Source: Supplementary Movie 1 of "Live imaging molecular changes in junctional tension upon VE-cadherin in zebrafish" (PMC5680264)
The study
The authors built a zebrafish line carrying a FRET tension sensor in VE-cadherin, a cell-cell junction protein of blood vessel lining cells, and use it to follow junctional tension in the dorsal aorta during development and after genetic or chemical treatments.

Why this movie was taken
It is a check on embryos in which both zebrafish Vegfr2 homologues, kdr and kdrl, were knocked down with morpholinos (1 ng each, a dose meant to give partial loss of function). Bright field, no fluorescent marker. Left: un-injected control (uic); right: kdr/kdrl morphant (MO), both living embryos at 3 dpf (days post fertilisation). Labels mark the dorsal aorta (DA) and, below it, the posterior cardinal vein (PCV). Each side is described as a z-stack, so the focal plane changes through the 45 frames; changes between frames can come from focus as well as from movement. Frame interval, z-step and scale are not given.

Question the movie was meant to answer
What is the state of blood circulation in the labelled vessels of the morphant, compared with the un-injected control?

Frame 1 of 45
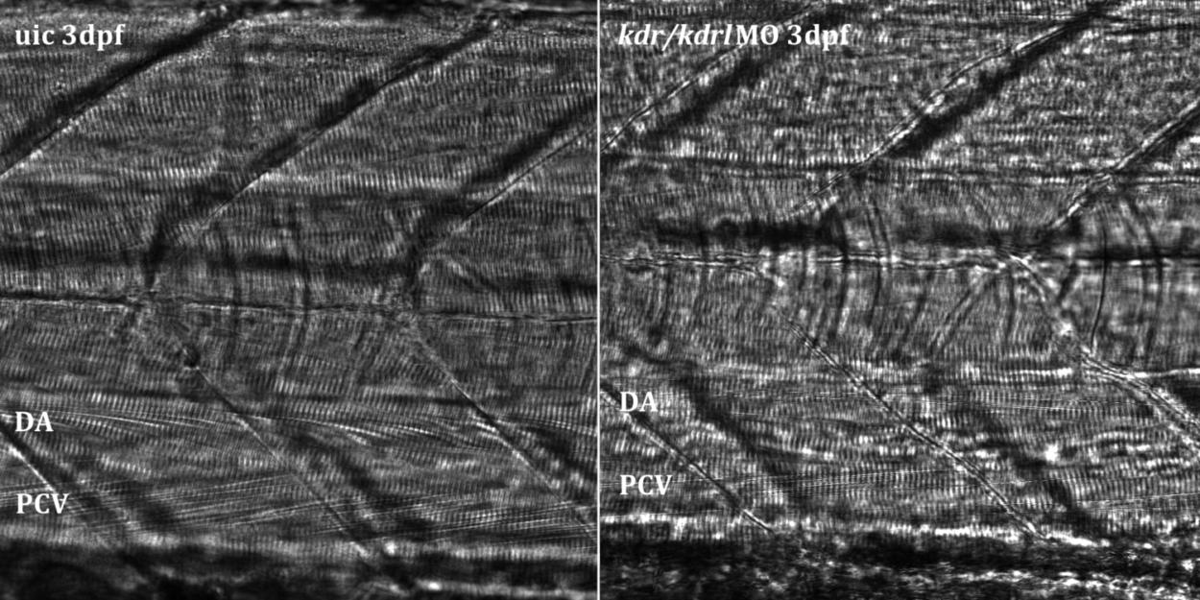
In the trunk of a 3 dpf zebrafish, the heart drives red cells tailward through the dorsal aorta, just beneath the notochord, and they return through the posterior cardinal vein directly below it. The endothelial cells lining both vessels depend on Vegf signalling, and in zebrafish Kdr and Kdrl act together in this role: losing both resembles loss of Vegf itself (PMC2367445). Sensitivity differs between vessels. With mild Vegfa knockdown, fish can lose intersegmental vessels yet keep their axial ones, whereas stronger loss can abolish both (PMC2448381). Partial knockdown should therefore leave a usable aorta and vein, and that matters here because flow itself loads endothelial junctions: a change in VE-cadherin tension would be hard to assign to Vegfr2 if blood had also stopped.

At this first plane both embryos show mainly the body-wall muscle lateral to the vessels. Their fibres carry regular sarcomere striations, oblique myosepta divide the segments into chevrons pointing toward the head, and the morphant's trunk is not grossly malformed in this region. Vessel walls are not resolved, but fine oblique streaks already cross the DA and PCV levels in both fish, broad in the control and thinner and shallower in the morphant. They could be fast red cells seen through the muscle; one plane cannot show movement, so circulation cannot yet be judged in either fish.

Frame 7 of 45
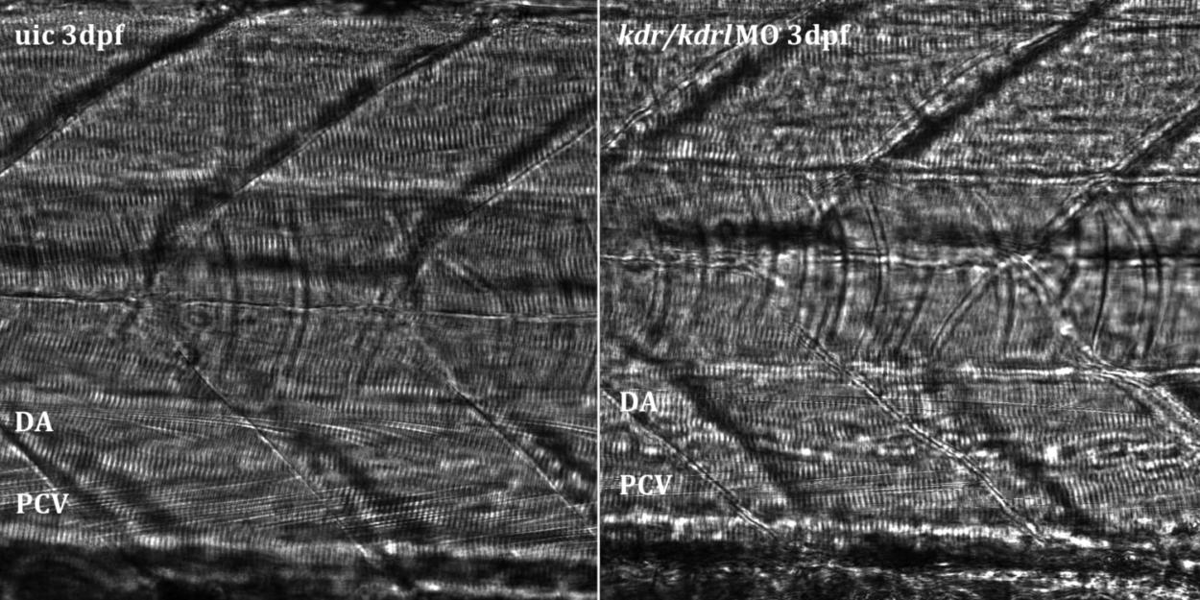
Both fish are circulating blood through their trunk vessels. In the control, oblique streaks cross the DA and PCV levels and rearrange in every frame, while the muscle striations and myosepta over them stay put. Focus change or muscle contraction would have altered the muscle too, so these are most likely red cells moving too fast to resolve, seen through the overlying fibres. Streaks run slightly down toward the tail at the DA level and the opposite way at the PCV level. If the image was scanned line by line from dorsal to ventral, that is what tailward arterial and headward venous flow would produce.

The morphant does the same with finer marks. Hair-thin streaks at its DA and PCV levels are redrawn from frame to frame over unmoving striations, tilted the tailward way in the aorta and the headward way in the vein; a few aortic ones bend in frames 5 and 6. Its heart is therefore driving red cells round the axial loop. Thinner, shallower streaks could mean faster cells, narrower vessels or a slower scan, so speeds cannot be compared between the fish.

In the control, small dashes also come and go along two paths that climb beside the segment boundaries from the aorta to the dorsal edge of the trunk, probably single red cells in intersegmental vessels. I see none in the morphant.

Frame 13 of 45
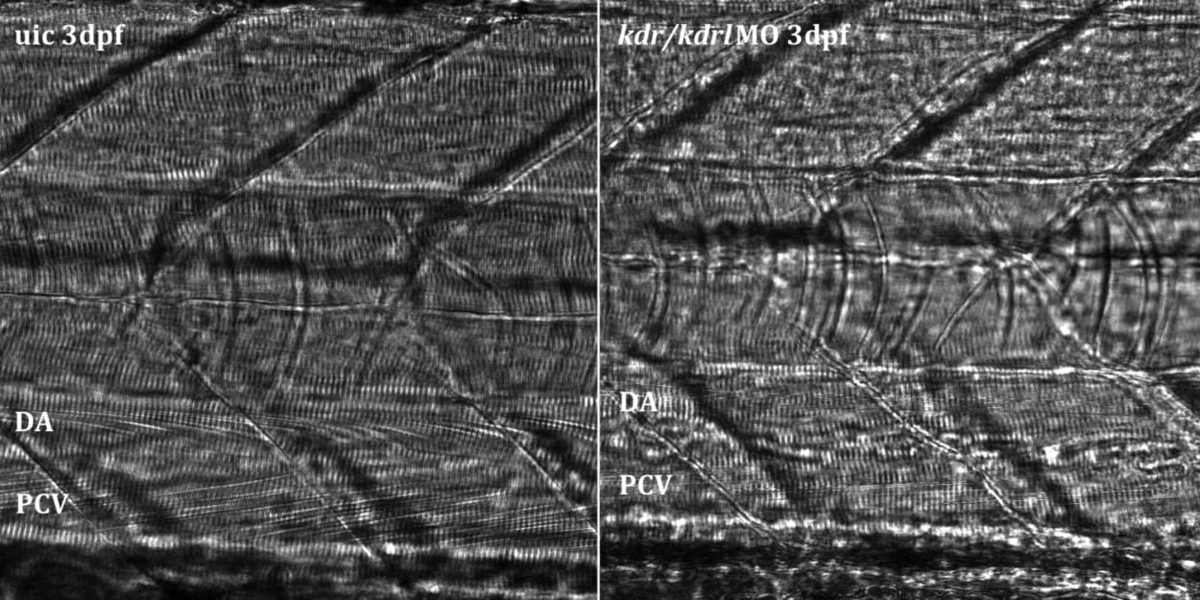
The control's arterial blood is probably pulsing with the heartbeat while its venous return runs more evenly. At the DA level, red-cell streaks lie long and shallow in frames 9 and 12, but steeper and curved in frames 8, 11 and 13; PCV streaks keep a more uniform slope. If the image was scanned line by line, a shallower streak means a cell that moved farther per line, so the changing arterial slopes would reflect acceleration and slowing within the cardiac cycle. The pulse is then damped across the capillary bed, as expected for a vein. With too few frames per beat, I cannot derive a heart rate or speed.

The morphant keeps circulating too. Thin streaks are redrawn at its PCV level in every frame, and at its DA level single red cells leave long lines in 9 and 12. In frame 11 aortic streaks bend downward toward the tail, as the control's do when cells slow within a scan, so its heart probably also delivers a pulse. Bright, beaded structures between its labelled vessels hold their positions; they lie outside both bands of moving streaks and are more likely tissue than blood. Control dashes go on tracing the intersegmental paths, still without a counterpart in the morphant.

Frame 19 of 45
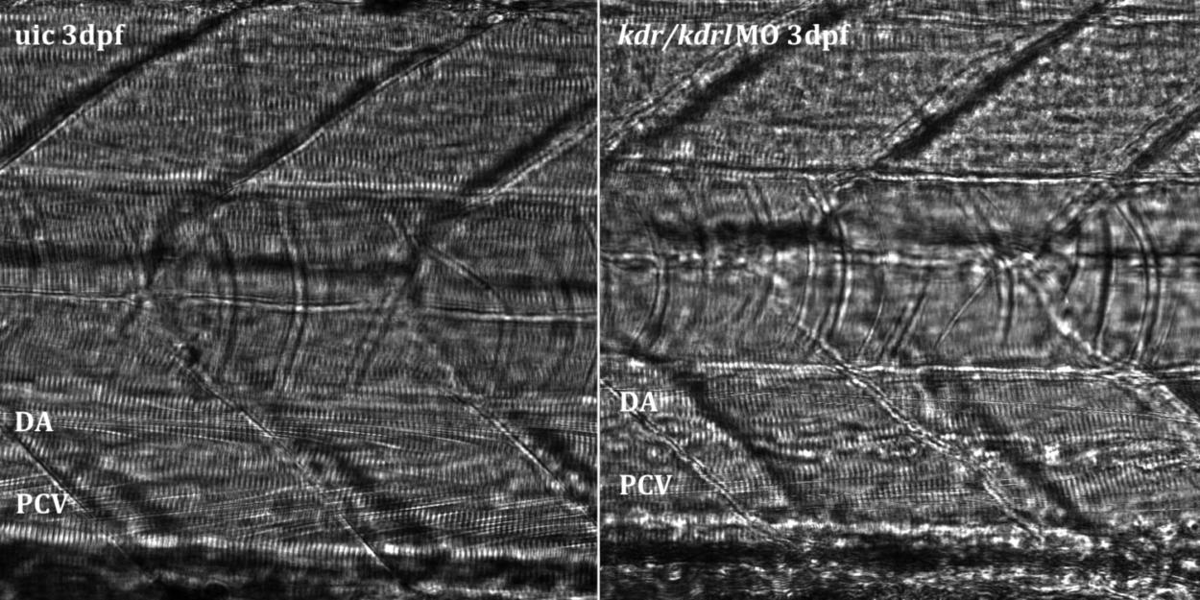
The control heart keeps driving the aorta in pulses while venous return stays steadier, and the evidence for pulsatility is now stronger. Aortic red-cell streaks are short, steep and curved in frames 14 and 17 but mostly long and shallow in 16 and 19, and frames 15 and 18 show both: steep in the dorsal part of the aorta, shallow in the ventral part. If scanning was line by line, those cells sped up during the short time it took to scan the vessel. A beat is then much shorter than a frame, and each frame catches a different beat at a different phase. The near three-frame recurrence is a stroboscopic pattern, not the length of a heartbeat. Streaks in the PCV persist throughout, with much less change in slope.

The morphant's aorta and vein still carry cells. Its aortic streaks include curved ones in frames 14, 16 and 18 and long thin ones in 17 and 19, and thin venous streaks with the opposite tilt are redrawn each frame. The striated fibres over them do not hide this flow. Its arched notochord borders shift slightly with focus, while beads between the vessels stay put.

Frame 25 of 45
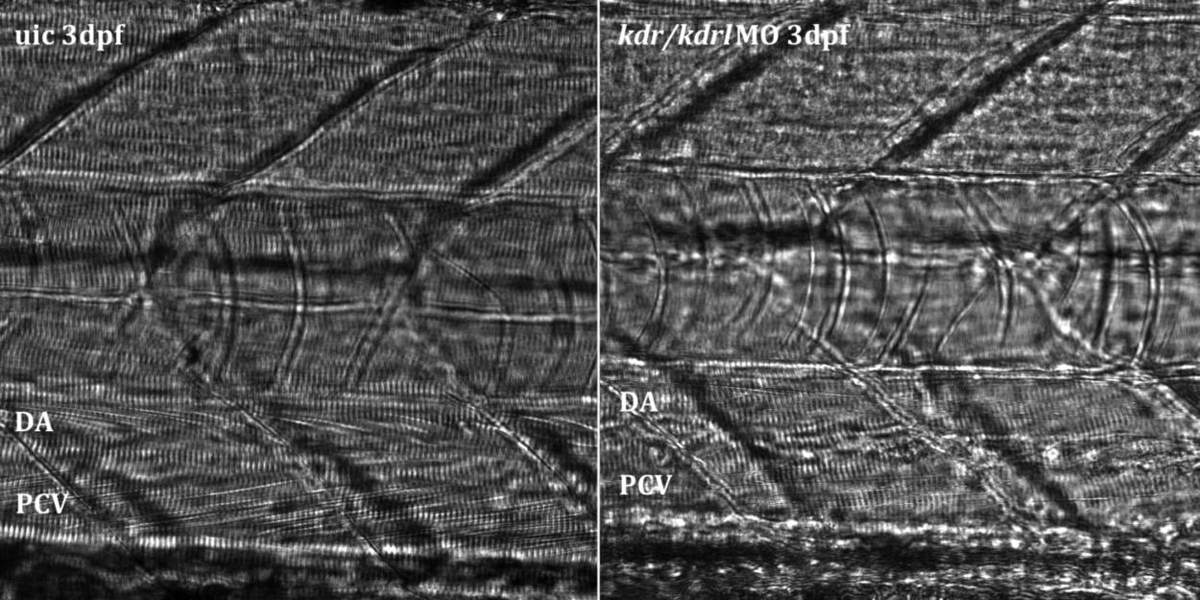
The control's arterial blood keeps surging and slowing with the heartbeat, and single frames catch both halves of the cycle. In frame 20 aortic red-cell streaks start shallow and bend downward at their tailward ends, so cells are decelerating, if lines were scanned from dorsal to ventral. Frame 21 is steep and curved almost throughout. In 22 the order reverses, steep dorsally and shallow ventrally, as cells pick up speed. Frames 23 and 24 are mostly shallow, and by 25 streaks are short and curved again. Because a whole slowdown fits within the scan of one vessel, these frames sample different beats, and the spacing of about four frames is not a heart rate. Streaks in the PCV persist with only modest slope changes, as expected for damped venous return.

The morphant goes on circulating: thin streaks rearrange at its DA level, clear in 21 and 24, and more strongly at its PCV level, where several long parallel ones cross in 23 to 25. A round, cell-sized body also moves headward across the PCV level from frame 21 to 25, covering about a fifth of the morphant view per frame, far slower than the streaking cells. It could be a white cell rolling along the vein or a particle drifting outside the fish. Beads between the vessels stay put.

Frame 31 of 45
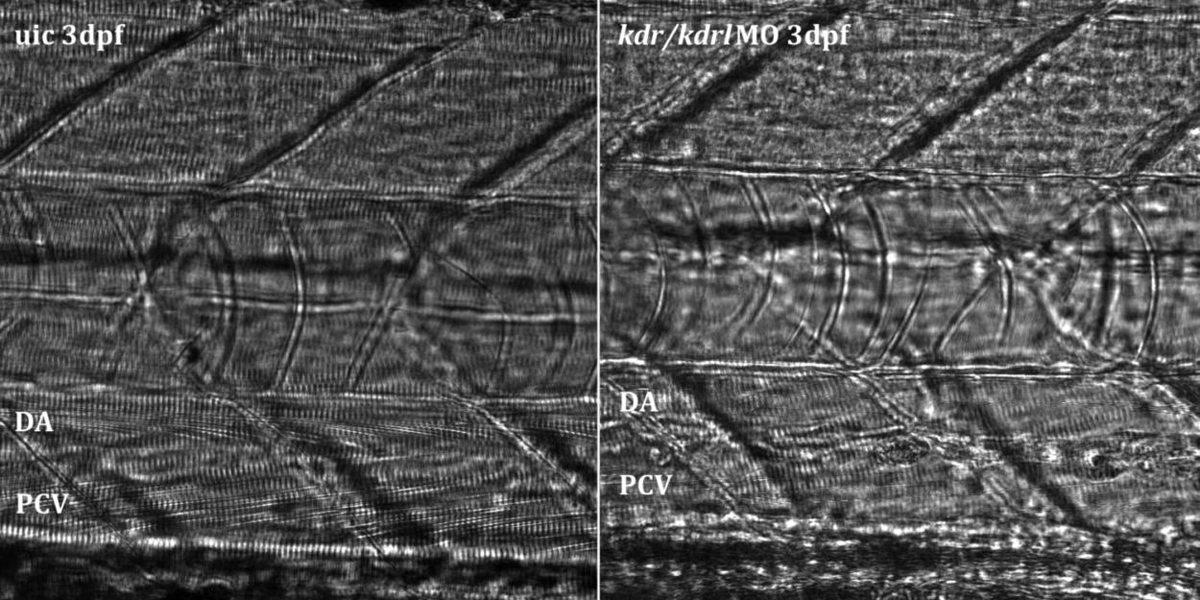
The control's aorta is caught in further surges and slowdowns while its vein keeps draining steadily. Aortic red-cell streaks are short and curved dorsally but shallow ventrally in frame 26, as cells speed up, mostly long and shallow in 27, bent downward toward the tail in 28, steep and curved in 29, then largely flat again in 30 and 31. These are phases of different beats, and their recurrence supports heartbeat-driven flow. PCV streaks persist throughout with only modest slope changes, and dashes still travel the intersegmental paths.

In the morphant, deeper tissue is coming into focus: granular, mottled clusters grow clearer between the labelled vessels by frames 29 to 31 and stay in place. They lie between the two bands in which blood moves, so tissue beside the vessels is likelier than blood stalled in either main lumen. Red cells are still passing: a group of long parallel streaks crosses the PCV level in frame 27, more follow in 28 and 30, and thin tailward-tilted lines mark the aorta in 28 and 31. They are fainter than at the start, probably because focus is changing, since venous and arterial streaks fade together.

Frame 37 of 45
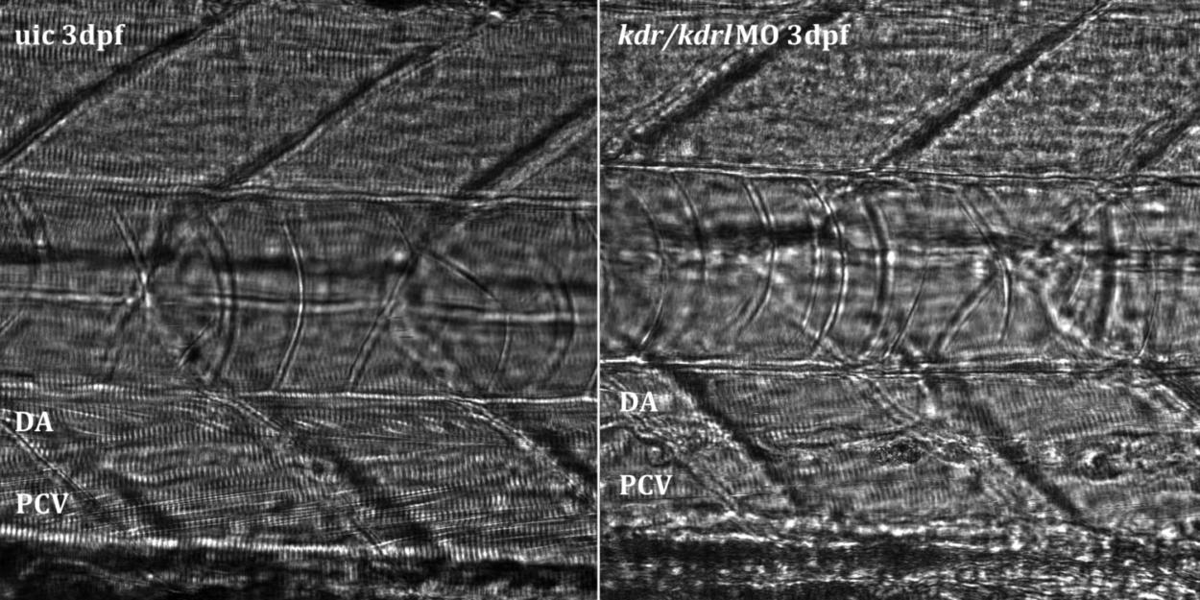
The control heart keeps its aorta pulsing while the vein keeps draining. Aortic red-cell streaks curve and shorten in frames 32 and 33, run long and shallow in 34 and mostly in 35, bend downward toward the tail in 36, and break into short curved marks by 37, again sampling different beats at successive phases. PCV streaks persist throughout with only modest slope changes.

In the morphant, tissue between the labelled vessels comes into better focus: wavy borders and a small ring-like outline near the labels, a granular oval body, and farther tailward a dark rounded body with a bright rim. All sharpen without travelling and sit between the aorta and vein, so they are probably cells or tissue beside the vessels; their shapes alone do not identify them, though pigment cells are one possibility. Blood moves past above and below them. Thin aortic streaks tilt tailward in frames 33 and 35, and venous streaks tilt headward in 33, 34 and 36, all redrawn between frames while the muscle stays still. The streaks are now faint, and with focus changing as well, that cannot be read as slowing flow.

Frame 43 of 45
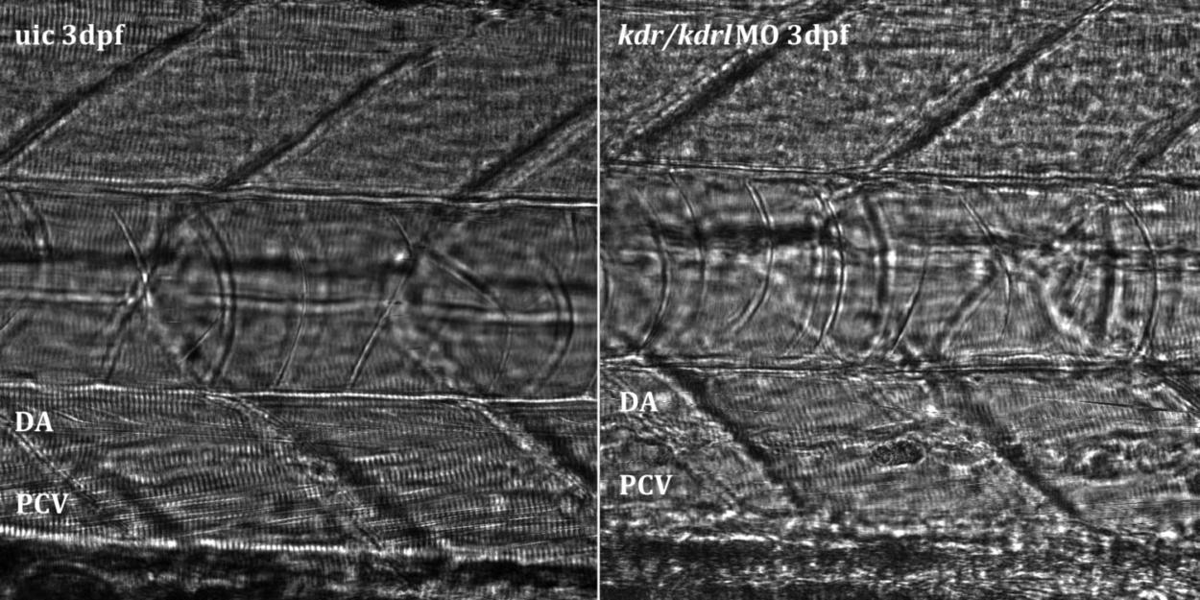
The control heart continues to pulse blood down the aorta, and red cells keep perfusing its intersegmental vessels. Aortic streaks run long and shallow in frames 38 and 39, bend downward toward the tail in 40, become short and curved in 41 and 42, then flatten again in the ventral part of the vessel in 43, while PCV streaks persist with little change. The small dashes that have come and go along the intersegmental paths since early in the stack stand out more clearly over the notochord now. They are probably single red cells in narrow vessels, although I cannot trace the walls.

In the morphant, the ring-like outline near the labels fades and the rimmed body blurs, while the granular oval body stays sharp, all gradually and without travel, as focus change would produce. Axial flow continues: thin streaks cross its DA level in 38 and 41 and a long dark one in 43, and headward-tilted streaks recur at its PCV level in 38 and 43. Along its segment boundaries I find no dashes like the control's. The likely difference is thus in the side branches: the aorta and vein carry blood, but intersegmental flow is absent or too sparse to see. Mild loss of Vegf signalling would fit that pattern.

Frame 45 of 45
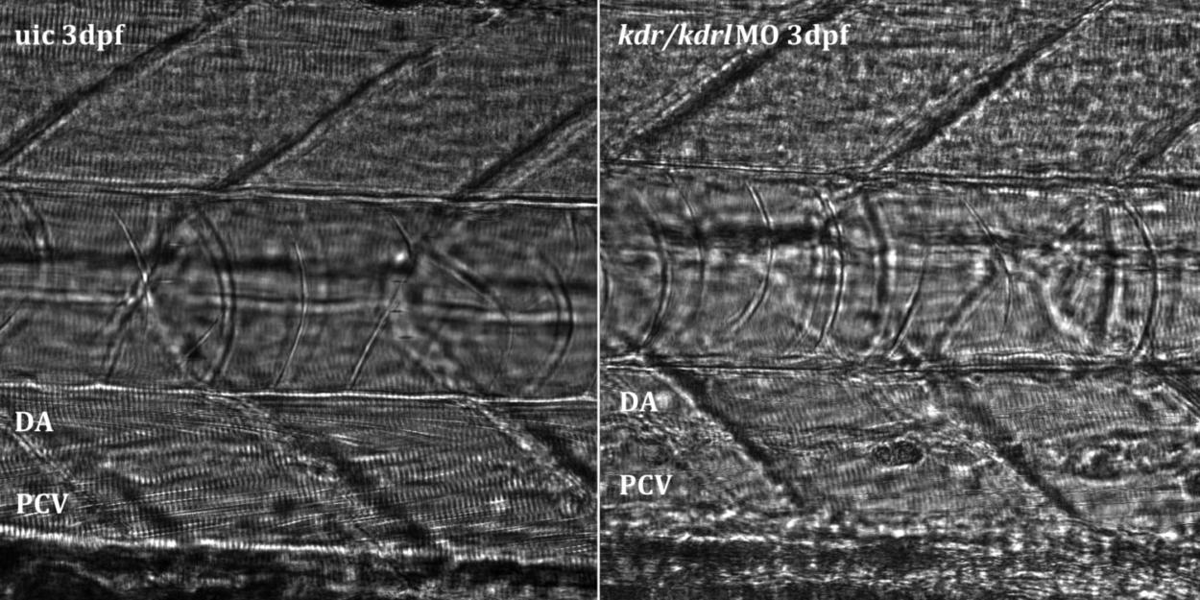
The control ends the movie with blood still moving through its aorta, vein and probably intersegmental vessels. Aortic red-cell streaks stay mostly shallow in frame 44, then begin to bend downward toward the tail in 45, as in earlier slowdowns. PCV streaks redraw every frame at nearly the same slope, and small dashes shift along the intersegmental paths from the notochord to the dorsal trunk.

The morphant also ends with its axial circulation running. Thin streaks change between frames 44 and 45 at both vessel levels, most clearly in the vein toward the tail, while the granular oval body and its neighbours between the vessels hold their places. Across the movie, the partial knockdown leaves trunk circulation intact in the aorta and vein, along with well-formed muscle and notochord. Junctions in this aorta are therefore still loaded by flow, and a change in their VE-cadherin tension would not need complete loss of circulation to explain it. Flow need not be normal, however: speed and pressure cannot be compared here, and no intersegmental flow is visible in the morphant. One pair of embryos cannot show how often either holds.

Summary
In a 3 dpf zebrafish, the heart drives red cells tailward through the dorsal aorta and they return through the posterior cardinal vein, so flow loads endothelial junctions while Vegfr2 signalling shapes the same cells. No time interval is given, so times are frame numbers.

The control circulated blood from frame 1 to 45: oblique streaks, best read as moving red cells recorded during a scan, were redrawn at both vessel levels while the muscle over them stayed put. Aortic streaks alternated between long, shallow and short, curved forms, often within one frame, so the frames sample different heartbeats. Venous streaks kept a steadier slope. Dashes along two paths from the aorta to the dorsal trunk showed probable intersegmental flow from early on, most clearly over the notochord late in the stack.

The morphant kept striated muscle, segment boundaries and a notochord, and it circulated blood as well. Thinner, shallower streaks were redrawn at its DA and PCV levels from the first frames to the last, with opposite tilts in the two vessels as in the control. They grew fainter as focus changed. Rounded and granular structures that sharpened between its vessels (about frames 29 to 45) stayed in place. No intersegmental dashes appeared.

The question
Circulation is intact in the labelled vessels of the morphant: red cells move through both the DA and the PCV, as in the control. Clear morphant examples are frames 7, 11 and 12 (both levels), 27 (PCV) and 43 to 45 (both). The tilts fit tailward arterial and headward venous flow. Movement changing from frame to frame concentrates in two bands at the labelled levels, while the notochord and the tissue between the vessels change far less. The movie answers whether blood flows, not how fast: streak slope and thickness depend on scan settings that are not given, and focal depth may differ between the fish. With one embryo per condition, frequency cannot be judged. The result supports using this dose to study junctional tension without total loss of flow.

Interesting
Control aortic streaks change slope repeatedly while venous streaks barely do. Aortic junctions may therefore bear cyclic load that venous junctions largely escape. Curved aortic streaks in the morphant (frames 11 and 14) suggest its pulse is kept too. The rate is unknown because frames alias the beat. High-speed imaging of labelled red cells, with heartbeat-gated tension measurements, would test both.

Dashes trace two control intersegmental vessels, but the morphant shows none in the same region although its axial red cells are visible. Its intersegmental vessels may be missing, unperfused or carrying too few cells to see. Mild Vegfa knockdown can reduce these vessels while sparing the axial ones (PMC2448381), so this may be the visible trace of partial Vegfr2 loss. Confidence is moderate. Angiography with an endothelial reporter would distinguish missing vessels from unperfused ones, and would matter because lost side branches could alter aortic load even with circulation intact.

Rounded structures between the morphant's vessels sharpen without travelling. They lie outside both bands of moving blood, so stalled blood in a main vessel is unlikely; pigment cells or other neighbouring tissue are possible. Labelling red cells (gata1) and endothelium with different fluorophores would settle it.

